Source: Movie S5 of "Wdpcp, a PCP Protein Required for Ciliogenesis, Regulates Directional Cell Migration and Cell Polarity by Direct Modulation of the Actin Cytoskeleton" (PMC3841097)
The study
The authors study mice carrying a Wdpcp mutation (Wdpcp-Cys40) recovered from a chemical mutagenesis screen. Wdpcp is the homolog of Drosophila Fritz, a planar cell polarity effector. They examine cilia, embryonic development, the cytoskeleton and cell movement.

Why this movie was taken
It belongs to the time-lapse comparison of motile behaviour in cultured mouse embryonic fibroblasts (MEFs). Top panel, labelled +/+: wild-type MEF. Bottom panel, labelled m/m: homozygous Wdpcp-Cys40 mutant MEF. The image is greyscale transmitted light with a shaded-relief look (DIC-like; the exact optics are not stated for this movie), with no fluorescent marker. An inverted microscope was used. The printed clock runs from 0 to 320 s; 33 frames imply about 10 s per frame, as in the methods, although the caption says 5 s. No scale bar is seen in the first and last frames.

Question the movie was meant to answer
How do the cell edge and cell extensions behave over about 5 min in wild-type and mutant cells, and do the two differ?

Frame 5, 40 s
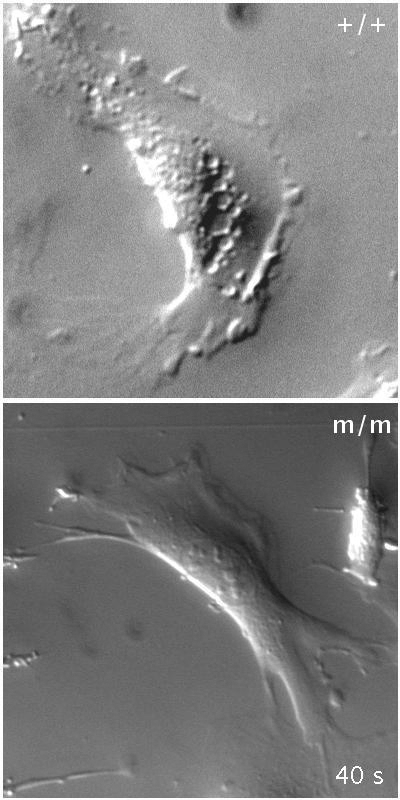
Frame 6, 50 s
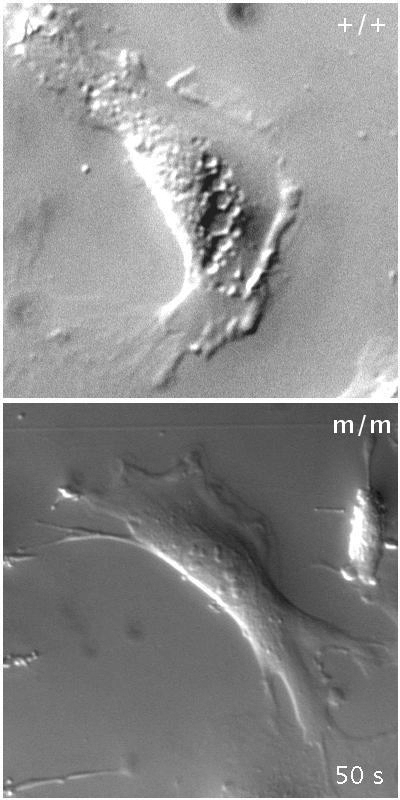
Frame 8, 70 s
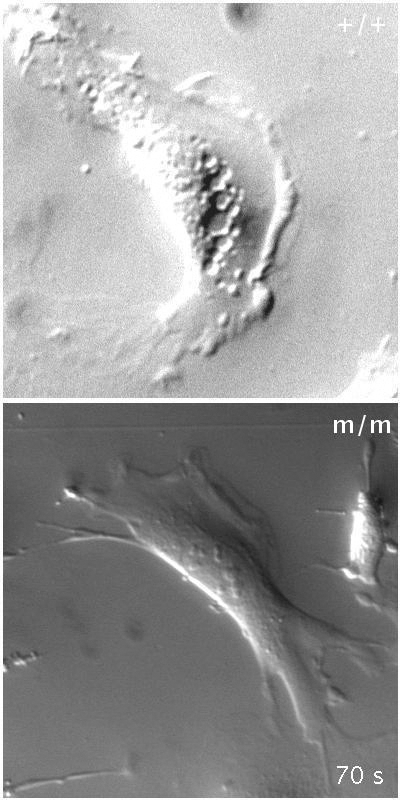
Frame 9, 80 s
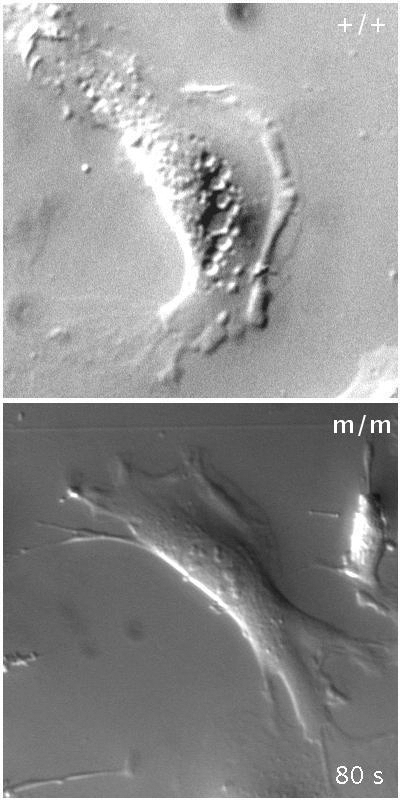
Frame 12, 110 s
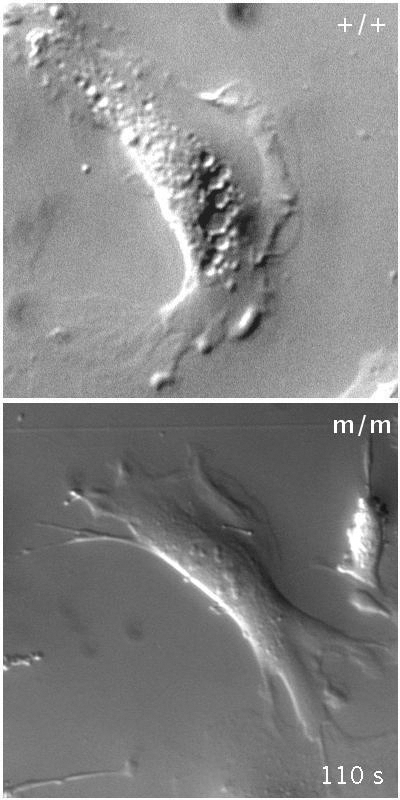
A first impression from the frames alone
One fold seems to travel sideways along the edge for about 200 s, meets the ruffle spreading the other way, then vanishes. Seen: a small angular fold near the shoulder at about 40 s can be followed frame to frame as an arc, low ridge, straight fold and sharp bright fold. It shifts steadily along the margin away from the tail, much farther than the edge itself advances. Meanwhile the crest/band lengthens toward the tail. The two features come together at about 220-240 s, and the sharp fold then shrinks and is nearly gone by 270 s. Established: fibroblast edges can carry lateral waves of protrusion and ruffling, and actin regulators can act as an excitable medium in which colliding waves extinguish each other. Inference: this may be two oppositely directed ruffle waves meeting, not separate folds appearing by chance. The notes treat them as separate local events.

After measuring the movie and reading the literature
A membrane fold creeps sideways along a fibroblast's edge
In one wild-type cell a sharp membrane fold moves about 9 micrometres sideways along the edge in 200 s and fades close to a second ruffle, but that ruffle survives and grows past the spot, so the two did not cancel each other out in this one event.

Three needed tests are missing: advance of the outer edge could not be measured reliably, the movie has no actin or Rac reporter, and no other movie shows a fibroblast. What follows is one fold in one wild-type cell.

That cell has a ruffling front on its convex side and a tail at upper left. A small bright fold near the tail shoulder slides along the margin. On a straightened margin it leaves one oblique track. A tracker run both ways gives the same path on two reference curves: 89 px between 40 and 240 s, 20 of 20 steps away from the tail, matched by 0 of 300 frame-shuffled controls. With the scale bar of Fig 9A read by eye, this is about 8.6 µm at 0.04 µm/s on the printed clock. The background barely moves, the nucleus and vacuoles move the other way in x, and the fold shifts only about 8 px outward. It pauses, jumps and at 170-200 s hands over from a rear to a forward arm, so it is not a rigid object.

The collision reading is weaker. The crest's clear tailward rush was at 60-80 s, and came within about 5 µm of the fold. The crest then dimmed while the fold went on, though the fold nearly paused at 110-140 s. The second crest rose almost at once along its length at 200-220 s. The fold faded at 250-260 s, and the crest tip then nearly doubled in relief and reached past the junction, while control contrasts stayed level. So neither of two approaches removed both ruffles. In each, one dimmed and one persisted, which leaves a one-sided interaction possible.

My preferred reading, at even odds, is that the fold is the tail-side end of the ruffling zone, stalling at a corner. From 80 s the margin ahead is rougher than behind in 17 of 17 frames, but in the 4 earlier frames the order is reversed, so this does not explain how the fold started. Cause and mechanism are untested.

The paper shows this cell in Fig 9A-D and scores ruffling as brightness fluctuation in boxes, without sideways travel; Figs 7 and 10 and Table S1 add nothing. The nearest published result, PMC4289068, already shows lateral ruffle pulses in fibroblasts with mutual annihilation or one survivor, and PMC2581916 shows lateral travel of edge activity. Only the slow speed and the stall at a peripheral corner remain, in one cell. A kymograph of many cells with an Arp2/3 or WAVE reporter would test whether fading depends on meeting.

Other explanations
1) Mutual extinction of two opposed excitable waves, about 7%. For: fading when close to the crest; fibroblast dorsal ruffles annihilate about 12 µm apart, so a gap is no objection. Against: 0 of 2 approaches lost both: near 80-110 s the fold survived, near 240-270 s the crest survived and grew; the second crest shows no clear tailward advance.
2) One-sided collision or fusion, about 25%. For: in each of the 2 approaches one ruffle dimmed and the other persisted; PMC4289068 reports one survivor in 21% of pulse collisions. Against: no advancing opponent at the second approach; the timing may be chance (1 final meeting).
3) Oblique ridge swept rearward (scissor effect), about 13%. For: the fold is tilted to the margin and the cell body moves. Against: both ends move along the margin and the mean position does not move inward. Outer-edge advance was not measurable, so this is not excluded.
4) Separate folds appearing in sequence by chance, about 3%. For: handover at 170-200 s, jump at 160-170 s. Against: overlap in every frame pair; 0 of 300 shuffles matched.
5) Drift, focus, lighting or shaded-relief direction, about 2%. Background shift 0.7 px or less, stable control contrasts, and a near-horizontal fold was bright at 80-100 s.

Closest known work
Nearest: PMC4289068 (opened), NIH 3T3 X2 fibroblasts. Same: actin ruffle pulses travel laterally at nearly constant speed (0.12 ± 0.03 µm/s, 38 cells), 79% of collisions annihilate mutually and 21% leave one survivor; ruffles can stall near the cell edge. Differs: circular dorsal ruffles between nucleus and edge on patterned disks, about 3 times faster.
PMC2581916 (opened), spreading fibroblasts. Same: edge activity travels along the margin (0.38 µm/s average, up to 90-100 µm). Differs: periodic contractions, about 9 times faster, no meeting of folds in the passages read. It cites Döbereiner 2006, 'Lateral membrane waves constitute a universal dynamic pattern of motile cells' (title only seen).
PMC5481797 (opened): dorsal ruffles as fronts in a bistable medium; colliding fronts fuse, pinning at boundaries. Differs: dorsal rings.
PMC3206032 (opened): ventral actin waves, 1.61 ± 1.06 µm/min in U2OS, infrequent in MEFs. Similar speed, different place.
PMC2910478 (opened): filopodia moving laterally along a lamellipodium. Differs: filopodia.
PMC1945041: tried, not available, untested lead.
Left as new: only the slow speed at a peripheral MEF margin and the stall at a corner, in one cell.

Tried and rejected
Mutual annihilation as the main reading: 0 of 2 approaches lost both ruffles. Stage drift and body motion: too small or opposite. Chance sequence: 0 of 300 shuffles. Outer-edge advance: detector unreliable, no result. The tracker in a check (biased forward) jumped to the crest after 250 s; later values dropped, and the unbiased one used. Opposed shoulder fold, 140-240 s: only s about 277 to 265, about 1 µm, too little to call a wave. 'The fold always bounds quiet from ruffling margin': narrowed to 80-240 s, because 4 of 4 earlier frames go the other way. Mutant comparison: 0 of 1, not informative.

